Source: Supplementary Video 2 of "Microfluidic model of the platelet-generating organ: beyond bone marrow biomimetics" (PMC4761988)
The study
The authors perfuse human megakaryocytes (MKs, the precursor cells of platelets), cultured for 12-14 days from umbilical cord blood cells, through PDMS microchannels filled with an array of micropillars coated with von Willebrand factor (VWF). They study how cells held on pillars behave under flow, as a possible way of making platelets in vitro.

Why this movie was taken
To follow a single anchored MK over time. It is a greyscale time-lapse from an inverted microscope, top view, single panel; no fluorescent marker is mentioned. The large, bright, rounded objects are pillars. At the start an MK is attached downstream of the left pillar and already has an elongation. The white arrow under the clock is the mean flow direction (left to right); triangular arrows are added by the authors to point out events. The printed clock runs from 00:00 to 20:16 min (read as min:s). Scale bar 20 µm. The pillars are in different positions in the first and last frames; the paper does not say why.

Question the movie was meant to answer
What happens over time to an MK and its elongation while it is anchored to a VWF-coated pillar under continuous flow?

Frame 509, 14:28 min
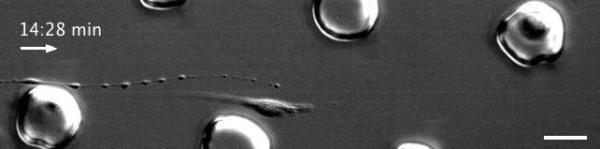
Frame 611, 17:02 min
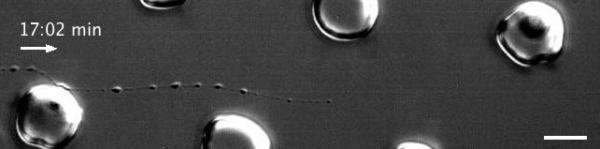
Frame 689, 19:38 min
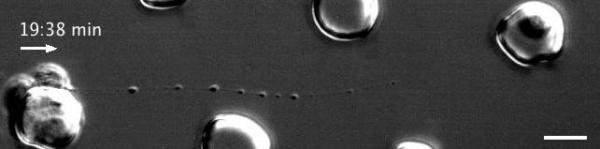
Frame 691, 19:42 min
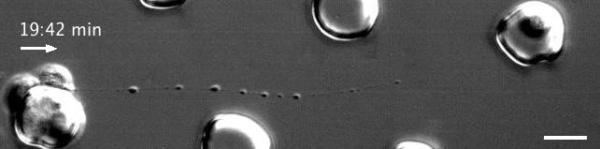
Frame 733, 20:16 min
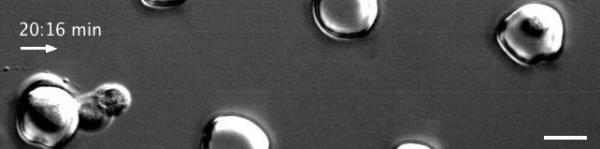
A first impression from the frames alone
The tip slows after shedding, then accelerates steadily as the free length grows. Frames (approximate sheet measurements): tip speed between successive sampled times after 17:02 is about 0.11, 0.16, 0.22, 0.26 and 0.4 µm/s, while length beyond the shoulder rises only from about 120 to 160 µm. Before 17:00 the tip averaged about 0.3 µm/s. Inference: elongation seems to depend on the drag collected by the distal thread, and rises faster than length, as expected if a viscous shaft also thins. A constant-rate motor process alone would not predict this ramp. Growth, tension and rupture could then form a self-limiting cycle that resets at each loss. The 12:28-17:00 cycle is noisier, so this rests mainly on one cycle.

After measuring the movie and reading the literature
Blood-cell thread slows each time it sheds
At four of four sheddings that could be measured, in two cells, the remaining thread of a platelet-forming cell stretched more slowly or drew back just after losing its end, but the later steady speed-up was clear in only one growth period.

What could not be tested comes first: flow was neither measured nor changed and nothing was inhibited, so no cause is shown.

A megakaryocyte held on a pillar trails a beaded thread and repeatedly loses its end. The first reader saw the tip slow after the loss at 17:02 and then speed up to the break at 20:04, and proposed drag on a growing free length in a cycle that resets at each loss.

I rebuilt the clock, checked drift and tracked beads. The slowing is real and repeats. Following the same bead, the new tip slows at 3 of 3 measurable losses in Video 2: 0.236 to 0.073 at 06:45, 0.304 to 0.164 at 12:24 and 0.226 to 0.135 µm/s at 17:02. In Video 3 the one loss tested turns slow advance into retraction. Two Video 2 losses cannot be measured. Placebo times gave as large a drop in 0-7% of cases. At 06:45 other cells touch the thread, so that event is the weakest.

The ramp is less general. In the last cycle speed rises from about 0.08 to 0.37 µm/s, even when cut before other cells arrive, and the gradient from pillar to tip shows stretching and not feed. But it contains stalls shared by all beads, and the other three cycles show no clear ramp of the true tip. At the same positions and similar lengths the earlier tip moved up to twice as fast. Free length alone or array position alone therefore does not set speed. Strain rate also rises more than a simple drag-and-thinning estimate.

Unloading is the simplest reading of the slowing: the lost piece had been pulling on the rest. Against it, ruptures tend to follow fast phases, so some slowing may be return to average, and the paper's peristaltic pump could fluctuate. The slowing was strongest at the tip at 17:02 but not at 06:45, so I withdraw the idea that it is always graded.

The paper already reports pauses, acceleration before rupture and fastest motion in long cells, with a partly flow-driven explanation; Fig. 3b and S4 show the shapes, and Fig. 3b shows flat or falling length after some ruptures. Figs 2, S1 and S3 add no speeds. The nearest other paper opened, on T. cruzi nanotubules, shows extension by flow and recoil when flow stops. What is left is the same-bead slowing at four losses in two cells: a modest new case of a known kind. Verdict: slowing confirmed, steady length-driven ramp not.

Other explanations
1. Selection: ruptures follow brief fast phases, so slower motion afterwards is expected without any drag effect. Placebo times do not select on speed, so this is not excluded; Video 3's reversal of direction is harder to explain this way. 15%.
2. A fluctuating flow or hold at the pillar that both breaks and slows the thread: synchronous stalls exist away from losses and a peristaltic pump was used. 10% for the slowing, about 25% as main source of the ramp.
3. Position in the array alone: excluded for the tip. At x 320-345 px speed was 0.302 in the earlier cycle and 0.160 in the last; at 345-369 px 0.264 and 0.189.
4. Free length alone: excluded by the same comparison, since position and length are almost one variable here.
5. Cell contact: clearly moves beads at 13:50-15:00 and confuses 06:45-10:20; not the main cause of the last ramp before 19:20.
6. Microtubule motors: a constant rate does not fit the last cycle; a changing active rate is untested. 5-10%.
7. Drift, freeze frames, mis-tracking: excluded for the last cycle.

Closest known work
PMC4761988 (source; opened): pauses, pre-rupture acceleration and fastest motion in long cells, credited partly to flow. New here: same-bead slowing at 4 of 4 measurable losses, and bead-resolved stretching in one ramp.
PMC10032539 (opened, passages): flow stretches membrane nanotubules of attached T. cruzi; fast phase then creep, extension rises with shear stress, parasites return when flow stops. Same: drag extends a cell-derived thread and removing it lets it recoil. Differs: flow is stopped, no shedding of the end, no beads.
Abstracts only: PMC4928115 (neutrophil tethers are load-bearing; cell jumps when one breaks), PMC6194603 and PMC7589885 (microtubules in proplatelets), PMC3667798 (VWF and terminal platelet production).
Searches (titles and abstracts only) found no paper measuring speed of a retained proplatelet before and after it sheds its end.

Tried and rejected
Nearest-neighbour linking merged tracks; replaced by anchored paths. First 12:24 trace caught a static feature at x about 215 px (tip ratio 0.73); masked and repeated (0.54).
My first claim that slowing is graded towards the tip held at 17:02 but failed at 06:45; withdrawn as a general statement.
10:24 loss: the trace jumps while a cell hides the thread; not counted.
Short-segment strain rates too noisy. Track before 910 s in that set unreliable, not used. The 13:00-15:00 part is contaminated by a sliding cell.
Video 3 frames 470-770 mostly too crowded.
Video 3, 777-857: 0.09, 0.02, 0.08, 0.07, 0.10, 0.18, 0.11 µm/s; 705-763 advances then retracts to -0.18.

